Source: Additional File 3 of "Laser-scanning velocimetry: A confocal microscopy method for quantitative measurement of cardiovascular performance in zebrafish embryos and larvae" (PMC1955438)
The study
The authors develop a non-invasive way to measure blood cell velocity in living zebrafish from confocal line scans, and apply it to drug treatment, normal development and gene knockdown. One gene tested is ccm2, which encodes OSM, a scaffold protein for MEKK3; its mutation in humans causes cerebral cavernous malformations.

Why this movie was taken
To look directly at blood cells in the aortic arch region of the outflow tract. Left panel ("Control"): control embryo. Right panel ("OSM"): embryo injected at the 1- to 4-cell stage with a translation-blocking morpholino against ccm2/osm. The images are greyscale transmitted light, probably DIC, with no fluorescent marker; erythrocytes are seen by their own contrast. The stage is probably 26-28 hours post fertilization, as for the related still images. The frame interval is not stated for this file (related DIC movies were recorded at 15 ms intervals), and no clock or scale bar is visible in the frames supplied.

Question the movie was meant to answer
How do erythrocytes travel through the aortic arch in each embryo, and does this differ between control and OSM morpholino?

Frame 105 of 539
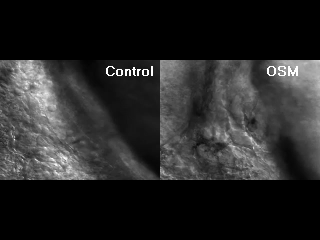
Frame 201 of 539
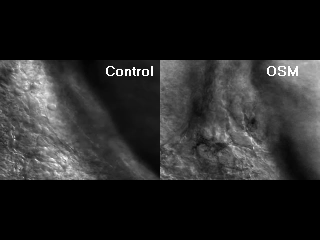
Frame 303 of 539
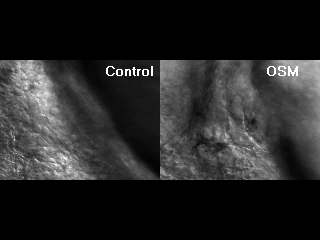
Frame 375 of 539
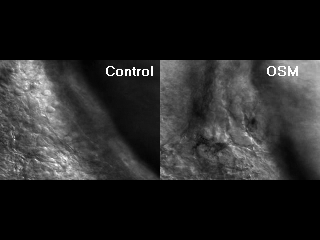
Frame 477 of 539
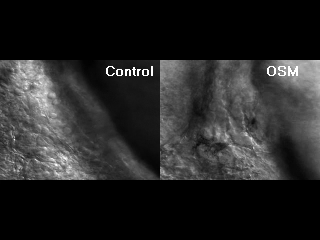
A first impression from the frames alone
About half of each forward stroke runs back in the morphant although its forward step is not visibly weaker. The same morphant erythrocytes, with spacing kept, slide back about 3.5 diameters after strokes of about seven (46-67, 292-303, 347-364, 457-482, 503-512), whereas control cells slip back about one. A weak pump should shorten the forward stroke first, so the selective excess of reverse flow points to poor retention of output: regurgitation into a dilated heart, or a downstream path that pushes blood back. It is a more specific functional defect than 'reduced flow', and mean velocity alone would hide it.

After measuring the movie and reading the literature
Blood runs far back after each morphant heartbeat
In the one ccm2-knockdown zebrafish embryo filmed, blood cells in the narrow arch channel slide back about four cell diameters after each heartbeat, roughly half of their forward advance, whereas cells in the one control embryo slip back only about one diameter.

What could not be tested comes first. There is one embryo per group and no second movie; outflow closure, matched sites, stages and rates, and mutants are out of reach. Cause is therefore inference.

The first reader saw erythrocytes in the ccm2-knockdown arch slide back after each stroke far more than control cells. That holds. The file repeats images: 539 frames hold about 124 distinct ones, some six per morphant beat. I straightened each channel, sorted images by beat phase, and asked which shift carries the cells of one image onto the next, against unrelated beats at the same phase. In the return phase 16 of 29 morphant steps go back 8 to 24 pixels, where chance gives 16%; five go the other way. In the control all 49 steps lie between -1 and +6. Across the whole return the morphant cells retreat 32 pixels, about four diameters, and the control cells 8, about one. Pairs visibly keep their spacing. The contrast holds in every visible segment of each channel.

The second half of the finding is softer. Net gain per beat is 35 pixels in the morphant and about 61 in the control, so forward strokes come to about 67 and 69, and shares to about 48% and 13%. But the control's fast stroke is badly sampled: 8 of 24 steps fit it, and resampling beats gives 34-72 pixels forward. Resampled shares, 0.57 (0.39-0.98) against 0.30 (0.12-1.28), overlap. "About half" is fair for the morphant; "forward not weaker" is compatible, not shown. Nor would equal displacement mean equal output, since the morphant channel is narrower (single file in the paper).

The return ends before the next stroke and keeps time with the heart, as if a valveless heart refilled from its own outflow. Ccm2 mutant hearts are large, thin-walled and without cushions. Recoil from a resistant path, delay, and an unmatched site remain open.

The source paper uses the movie for single-file travel and reads stenosis from flux, peak velocity and microangiograms. The latter divide adjacent frames, so by inference ignore direction. Minimum velocity appears only for normal development. The nearest paper opened measures reversing flow at the atrioventricular canal; ccm papers opened describe heart shape or presence of flow. Papers outside the open collection were not read. Left as new is one morphant arch with strong back-and-forth flow, worth a signed-velocity test in several embryos.

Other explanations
1. Downstream resistance or elastic recoil beyond the field: ~0.22. For: the paper infers a constriction and itself attributes day-2 retrograde motion in normal fish to resistance. Against, weakly: the return stops before the next stroke. Not excluded.
2. Developmental delay or general morpholino effect: ~0.15. For: one embryo, stage of this file not given. Against, weakly: the morphant beats faster per file frame (24.8 vs 31.6), valid only if both panels share one frame interval. The mRNA rescue in the paper was for flux, not reversal.
3. Unmatched site: the morphant segment may lie nearer the heart: ~0.1. The difference holds in all visible segments, but distances from the heart cannot be compared.
4. Aliasing or repeated frames: ~0.03 for the return. Duplicates were removed, and the null matched by phase gives 16% against 16 of 29 observed. Aliasing remains a real concern for the size of the forward stroke, above all in the control.

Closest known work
Nearest opened: PMC2773122, Vermot 2009. Same: reversing flow in zebrafish hearts before valves, quantified as retrograde flow fraction (~35% of cycle time in controls). Differs: AV canal, later stages, time rather than distance, gata morphants. LEFT AS NEW: a large return in the arch of one ccm2 morphant.
PMC1955438 (opened, source): same movie; constriction, flux and peak velocity, no reversal in morphants.
PMC9105545 (opened): ccm2 hearts big, thin-walled, without cushions; no flow direction.
PMC5794256 (opened, passages): Heg1/Krit1 in valve formation; word search found no retrograde or regurgitation measurement.
PMC6180302 (opened, passages): ccm2 m201 ballooning heart; presence of flow as a rescue criterion.
PMC11555420 (opened, passages): Krit1 loss prevents flow; no direction.
PMC7696531 (opened, passages): heg1 mutants, dilated hearts, slow flow; no regurgitation found.
PMC9409458 (opened, passages): valveless pumping review; retrograde flow changes with rate and preload.
PMC7969590 (not opened, search opening only): prkd2 outflow stenosis.

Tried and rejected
Every-frame tracking: most frames are repeats or blends. The 15 ms interval: 124 distinct images would span under 2 s yet hold ~21 morphant beats. Direct whole-stroke forward fits failed in both embryos. Unrestricted per-beat best matches are noisy: in the expected window in 5 of 14 (morphant return), 6 of 15 (morphant net), 10 of 16 (control return) and 4 of 16 (control net) beats. Bootstrapped retrograde shares overlap. Fixed-window segment fit crashed and was replaced. Faint second stream at lower left of the morphant panel could not be followed. Phase-averaged heart images do not tell filling from emptying.

